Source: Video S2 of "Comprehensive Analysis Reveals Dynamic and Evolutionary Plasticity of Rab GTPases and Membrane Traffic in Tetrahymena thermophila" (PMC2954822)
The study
Rabs are small GTPases that mark membrane compartments and control traffic between them. The authors list the Rabs of this single-celled ciliate, compare them with those of other organisms, check when they are expressed, and film GFP-tagged versions in living cells.

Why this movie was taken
It belongs to the part on the phagocytic pathway. Cells carry TtRabD20 fused to monomeric GFP (green, the only marker), expressed from a cadmium-inducible promoter. In general, cells were induced for about 2 h in a low-autofluorescence medium, then immobilised in a polymer solution or gel and imaged by confocal microscopy at room temperature. Single panel. Frames were collected at 1 per second and play at 10 times that rate; the file has 200 frames. No clock or scale bar is shown; the paper gives cells as about 50 by 20 µm.

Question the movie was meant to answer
Where is RabD20-GFP in a living cell, and what happens over time to the structures it labels?

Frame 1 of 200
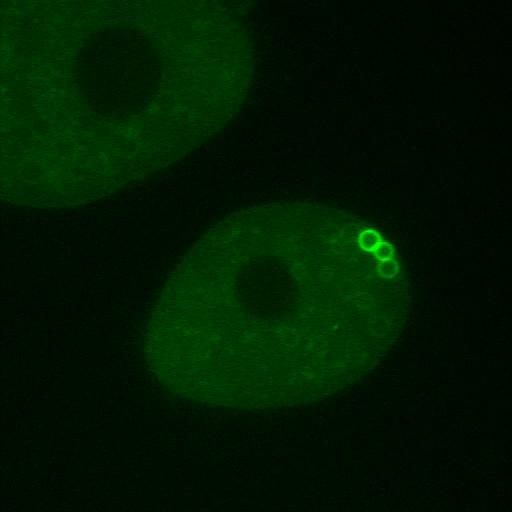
A Tetrahymena cell feeds by packing particles and fluid into phagosomes (food vacuoles) at its oral apparatus. From other work, each vacuole then acidifies, gains digestive enzymes by fusion, recycles membrane and finally empties at the cytoproct near the rear. Rabs help set this sequence: in the GTP-bound form they sit on a membrane and recruit tethers and motors, and after GTP hydrolysis they can be extracted to the cytosol. The movie asks which stage RabD20 marks, and whether its vacuoles gain or lose it, move, fuse or empty.

At the start, RabD20 is concentrated on three vacuoles pressed together just beneath the cortex at one end of the cell. It coats their limiting membranes and leaves the lumens dim, and their diameter, roughly 2.5–3 µm if the cell is of typical length, suits phagosomes. The coats are unequal, so the vacuoles may differ in maturity; the extra signal at contacts may simply be two membranes side by side. Fainter rings elsewhere in this cell carry little RabD20, so strong loading is selective. The hazy cytoplasm probably holds a soluble pool, perhaps enlarged by induced expression. The macronucleus excludes the protein. The neighbouring cell shows only faint rings, but part of it lies out of view, so it may hold loaded vacuoles that cannot be seen. Which end is the oral one cannot be told here.

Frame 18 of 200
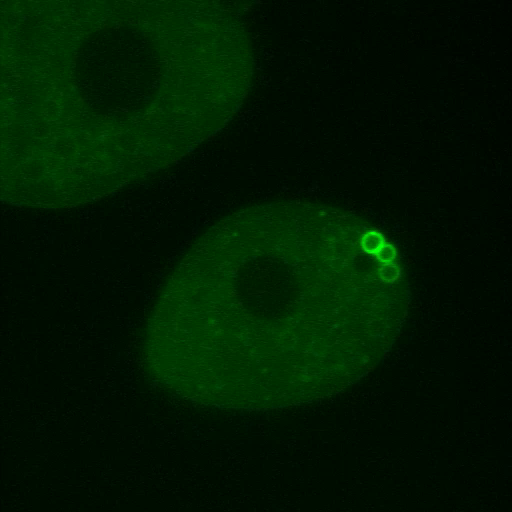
An unlabelled, fluid-looking compartment is swelling just inward of the three RabD20 vacuoles. It first appears as a small dark gap about 8 s into the interval, then enlarges into a round space nearly as wide as the vacuoles. It excludes the cytosolic pool and has no RabD20 coat. Its place and pace suit the contractile vacuole collecting water, which in Tetrahymena lies near the posterior end. If so, this is the rear of the cell, where the cytoproct also lies, but only a discharge and refill would confirm it; an unlabelled vacuole drifting into focus is still possible.

The three vacuoles keep their coats and their ranking in brightness, so RabD20 is stable on them over 17 s, with no fusion or emptying. They shift by less than a micrometre, perhaps nudged by the swelling. The dimmest pulls slightly away from its neighbour and their bright junction weakens, which supports two apposed membranes. Small RabD20 puncta come and go, probably vesicles crossing the focal plane.

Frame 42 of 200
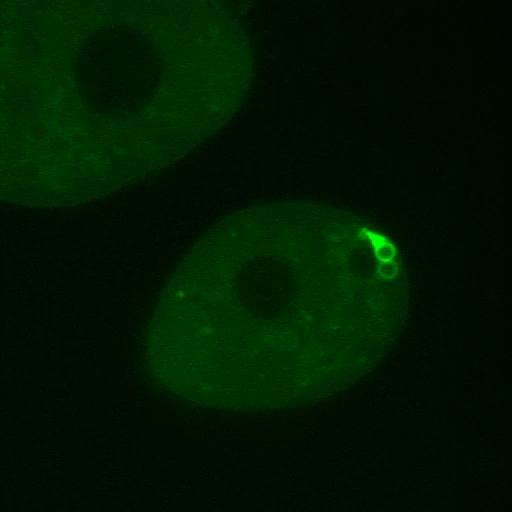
The brightest RabD20 vacuole has collapsed, most likely by emptying at the cytoproct. It is round until 13 s into the interval, is drawn into a teardrop pointing along the cortex one second later, and by the next second has lost its lumen, leaving a lumpy, intensely labelled mass. So fast a loss suits sudden opening and discharge better than slow shrinkage. Its middle neighbour neither swells nor loses its coat, which argues against fusion between them. The unlabelled contents cannot be seen leaving, so rupture inside the cell is not strictly excluded.

RabD20 stays on the membrane after collapse: the summed signal of the cluster hardly changes, as expected if the same coat is folded into a smaller space, although its brightest part is clipped. A bright piece lies apart from the mass, beside the cortex, for about 3 s and then merges back into it, so it was probably still joined by membrane out of focus, or rejoined. The mass next draws into a wedge tapering along the cortex, with a faint ring at its tip. In ciliates such spent membrane is known to be retrieved from the cytoproct as vesicles, but none is seen to leave yet.

This suggests RabD20 marks late, egestion-ready vacuoles, perhaps with coats that strengthen before emptying. The presumed contractile vacuole grows from about 2.3 to 4 µm without discharging, which fits a posterior location.

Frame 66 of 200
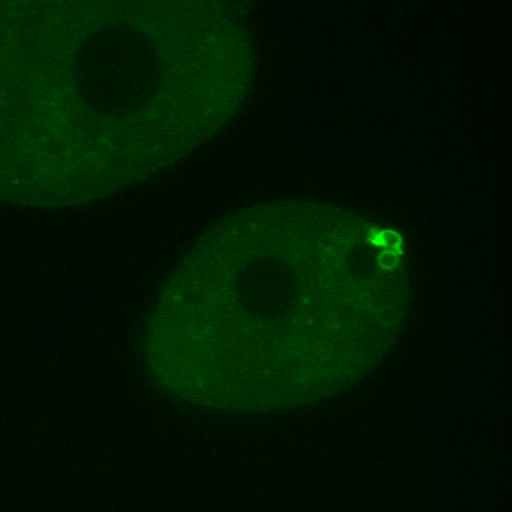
The middle RabD20 vacuole now appears to be taking its turn at the cytoproct. It keeps a round coat for 23 s, then within a single second jumps about 2 µm toward the cortex, to a place beside the collapsed membrane, and its outline widens and distorts. Its coat is now strong on the cortical side but thin toward the last vacuole, and a short labelled spike runs along the cortex. So abrupt a jump suggests docking or membrane rearranging as the vacuole opens to the outside; since a lumen remains, full emptying is not yet shown. The last vacuole follows, still round, as if queued.

Meanwhile the spent membrane shortens from a wedge to a compact clump with a hazy fringe. The summed RabD20 signal of the cluster does not fall while this happens, so most of the change is probably refolding, and any retrieval must be small or hidden because the brightest part is clipped. RabD20 thus persists on this membrane for over 30 s after collapse. The presumed contractile vacuole keeps swelling, from about 4 to 5 µm across, and has not discharged, so its identity remains unconfirmed.

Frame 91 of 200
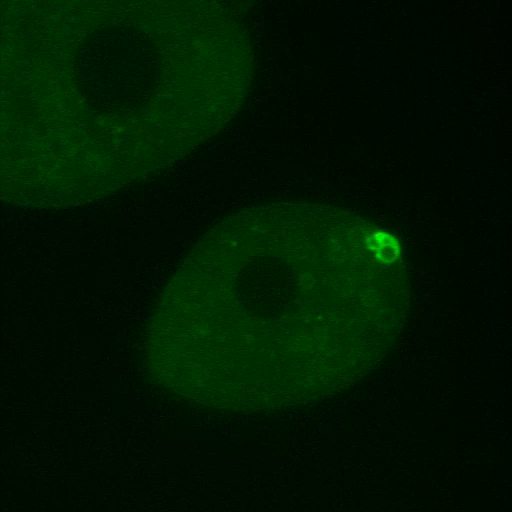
The middle RabD20 vacuole has most likely emptied beside the first one's site, making this the second collapse in sequence. Its lumen narrows to a slit over about 8 s and is lost by about 10–13 s, far slower than the first, and its coat is left as a thick crescent draped over the cortical side of the last vacuole. That vacuole moves about 2 µm along the cortex toward the site within 10 s but keeps a round lumen, which argues against the two having fused. Its coat looks brighter, though most of that signal is probably the neighbour's folded membrane lying against it, since its free side gains little.

RabD20 again stays on the spent membrane, which breaks up into lumps and a small inward loop. About 8 s in, a thin labelled tubule juts into the cytoplasm for a second, and in its place a separate spot lies about 2 µm beyond the clump for the next 2 s, then fades and is lost. This looks like a tubule pinching off a piece, the expected route of membrane retrieval, although the spot may still have been joined out of focus.

The unlabelled compartment swells to about 6 µm and then vanishes within one second, 20 s into the interval, leaving no RabD20-labelled remnant. Such an abrupt loss strongly supports a contractile vacuole expelling its water, and hence a posterior location near the cytoproct; refilling would settle it.

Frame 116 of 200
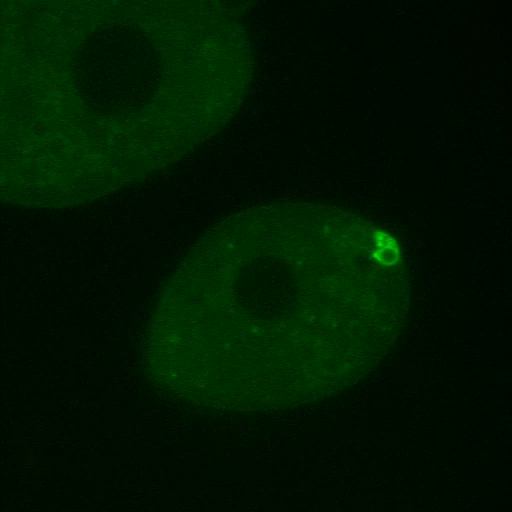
The spent vacuole membrane is being remodelled and probably retrieved, while the last RabD20 vacuole waits. The inner edge changes every second or two: the loop becomes a row of beads within 2 s, then a rounded knob, then a loop again, and at 8 s a ragged strand pointing into the cytoplasm, which is gone 2 s later. A labelled spot lies free about 2–3 µm from the cluster at 14 s but is seen only for a second. Repeated tubulation with fission of small vesicles would explain this, but retraction or leaving the focal plane remain possible. In Dictyostelium, a membrane protein delivered to the surface by premature egestion is probably carried away as vesicles along microtubules (PMC2796722); whether this cell does the same cannot be seen. The membrane left behind is smaller and granular, still carrying RabD20, so much of the Rab has not been released to the cytosol.

The last vacuole keeps its round lumen and full coat for all 25 s, with a changing labelled lobe on its inner side that could be attached remnant membrane. Lying near the site is evidently not enough to trigger emptying.

A dark, uncoated space reappears just inward of this vacuole about 25 s after the earlier one vanished. This refilling strongly supports a contractile vacuole, and so a posterior location.

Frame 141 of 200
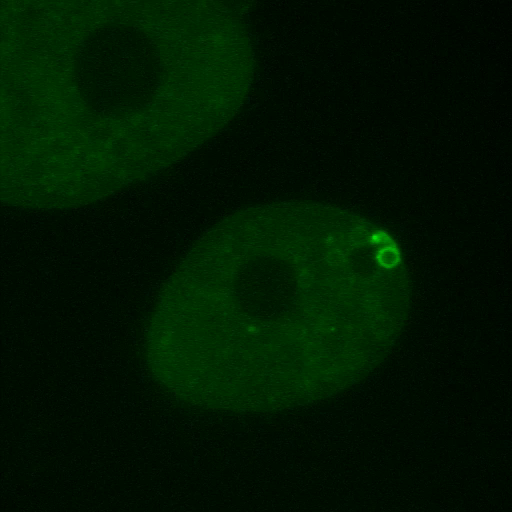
The cell is still clearing the membrane left by the two emptied vacuoles. The granular clump thins over about 25 s and ends as a dim strip along the cortex with one bright knot at its inner end; the labelled signal outside the last vacuole falls by roughly a quarter. Retrieval as small pieces is now partly visible: about 11 s in, a spike forms on the inner side of the cluster, and 2 s later a labelled spot lies free of it, which moves nearly 2 µm through the cytoplasm in the next 2 s as it fades. This fits a vesicle budding off, though one that dims while leaving focus cannot be traced further. RabD20 coming off the membrane, or part of the clump leaving focus, could also contribute. The clump extends inward again near 19 s and gathers into the knot, whose detachment is not seen.

The last vacuole keeps a full coat and a round lumen. Its inner lobe shrinks to a slight bump, so that was probably attached remnant rather than part of the vacuole. It still has not emptied, perhaps because the site must be cleared or the vacuole must first dock.

The contractile vacuole swells steadily to slightly more than the width of its neighbour, without gaining RabD20. The Rab thus distinguishes phagosomal membrane from this adjacent compartment.

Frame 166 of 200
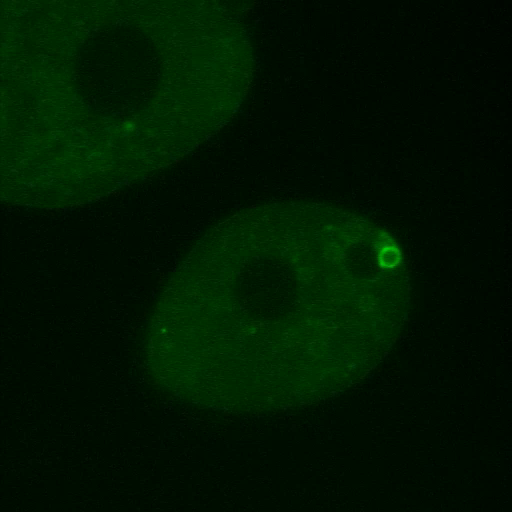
The cell has nearly finished clearing the spent membrane, roughly 90 s after the second vacuole lost its lumen. The bright knot spreads and dims by 5–7 s, sharpens again at 8 s, and is then pulled inward: it stretches toward the cytoplasm at 9 s, shows a faint speck beyond it at 10 s, and is gone by 12–13 s. The labelled signal outside the last vacuole falls by more than half in these few seconds, leaving a faint strip along the cortex that then hardly changes. Clearing thus ends with a short burst rather than a steady fade. The last vacuole's coat, on the side away from this membrane, brightens meanwhile, so bleaching does not explain the loss. Fission and departure of a vesicle is the likeliest cause, but the piece is not followed, so RabD20 could also be extracted to the cytosol, or the knot could have left focus.

The last vacuole keeps its lumen and continuous RabD20 coat, but its outline becomes slightly angular, with a thickened inner corner beside the contractile vacuole. This may be compression by its neighbour or a small attached membrane; it is not yet emptying. A largely cleared site has therefore not triggered egestion at once, so docking or another signal may be limiting. The contractile vacuole keeps filling, from about 3.7 to 5.2 µm, still uncoated and without discharging.

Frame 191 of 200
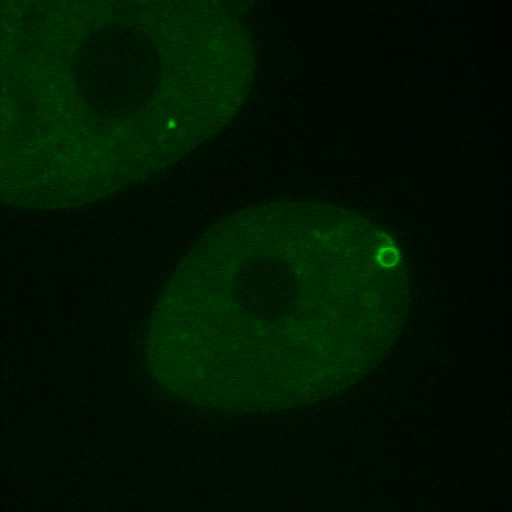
The contractile vacuole has most likely expelled its water again: it swells to nearly 6 µm, is still full-sized 16 s into the interval and is gone one second later, leaving no labelled remnant. This second abrupt loss comes 97 s after the first. The refill and repeat loss make its identity, and so a posterior location, much more secure; in Tetrahymena the contractile vacuole pores and the cytoproct both lie near the posterior end (PMC10565251).

The last RabD20 vacuole keeps its lumen and coat and shifts slightly inward. It ends rounder, but its corners began smoothing before the discharge, so compression by the contractile vacuole was not the only cause. It has still not emptied.

Some spent membrane remains: the hazy fringe has resolved into a thin, labelled arc running along the cortex from the vacuole. A small labelled spot appears at its inner end and then beside the vacuole for about 3 s, perhaps one more piece being retrieved.

In the neighbouring cell, a RabD20 punctum near the macronucleus fades within the first few seconds. A bright one appears close by at 12 s and, if it is one object, moves about 5 µm in 12 s in uneven steps, mostly sideways past the macronucleus and only about 2 µm farther from it. This could be vesicle transport or cytoplasmic flow.

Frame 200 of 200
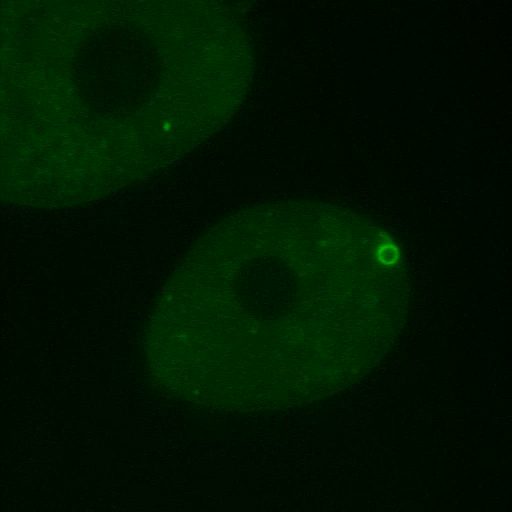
The last RabD20 vacuole is still intact when the movie ends, about two minutes after its neighbour lost its lumen, so proximity and a largely cleared site were not enough to trigger egestion. A small labelled spike projects from its inner side for about 2–3 s and is gone by 5 s, leaving a round coat. This could be a vesicle docking or leaving, or a brief tubule, but neither fusion nor fission is resolved. The arc of spent membrane shortens to a hazy taper, consistent with continued retrieval or a shift in focus.

Deeper in the cytoplasm, a faint RabD20 membrane briefly forms a ring, then appears as scattered spots, probably a weakly loaded compartment crossing the focal plane. The contractile vacuole has not clearly refilled 17 s after its discharge, as expected given its earlier lag of about 25 s. The neighbour's punctum jumps about 1.5 µm and partly returns, which weakens the case for sustained directed transport.

Overall, RabD20 stays on vacuoles through probable egestion and onto their spent membrane.

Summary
Tetrahymena digests food in phagosomes, then egests the residue at the posterior cytoproct and retrieves the membrane. Three vacuoles coated with RabD20 start clustered beneath the cortex. The brightest collapses within about 2 s, at 30–32 s, probably by emptying outside, and leaves a strongly labelled wedge of folded membrane. The middle vacuole jumps about 2 µm toward the cortex beside it at 64–65 s and loses its lumen over the next 10–13 s. RabD20 stays on the spent membrane, which is remodelled every second or two into lumps, loops, beads and strands. Labelled spots briefly detach, at about 74 s and 128 s, and the second moves nearly 2 µm before fading. A last knot stretches inward and disappears at about 149–153 s, leaving a faint strip. This fits retrieval as small vesicles, though no piece was followed to a destination. The third vacuole moves up to the site yet remains intact at 199 s. Beside them an uncoated compartment swells steadily to about 6 µm, vanishes within a second at 85 s, reappears about 25 s later, and vanishes again at 182 s. It is very probably the contractile vacuole, which supports a posterior location.

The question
The movie answers this partly. The location is clear: RabD20 coats the limiting membrane of a few phagosome-like vacuoles at the cortex, with weaker rings, puncta and a probable cytosolic pool elsewhere (frame 1). The fate is clear in outline: two vacuoles collapse in turn within 2–3 µm of each other, and RabD20 remains on the collapsed membrane for tens of seconds before the signal dwindles (frames 42, 91, 116, 166). Egestion is the best reading. The next movie of this cell supports it, because there the third vacuole abruptly becomes a labelled crescent pressed against the cortex. Still, neither contents nor cytoproct are labelled. Nor does the movie show when RabD20 is first acquired, where it goes afterwards, whether it is needed, or whether induced expression alters its distribution.

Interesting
1. The third vacuole starts dimmest, yet even the side of its coat facing away from the spent membrane gains RabD20. That signal rises from soon after the middle vacuole empties and stands about 1.8 times higher above the cytoplasm by the end, while the cytoplasm itself fades (frames 66, 116, 166, 200). It may recruit RabD20 as it nears egestion, or receive it from spent membrane. The brightening is fairly secure, its cause is not. Bleaching the spent membrane or the vacuole, at endogenous expression, would separate these sources.

2. The vacuoles collapse in order of brightness, and the third waits about two minutes near a largely cleared site while its coat strengthens. RabD20 level might reflect readiness, or position alone might set the order. With two events this is weak. Many egestions could be scored with a cytoproct marker and fluorescent food, then repeated with RabD20 mutants.

3. Spent membrane persists for over a minute, extends tubules and sheds brief labelled spots before a final rapid loss. Retrieval may proceed by tubulation and fission, with RabD20 still on the pieces as they leave. Confidence is moderate, since focus loss could mimic detachment. Fast volumetric imaging with a second membrane marker, with and without dynamin or microtubule inhibition, would test it.

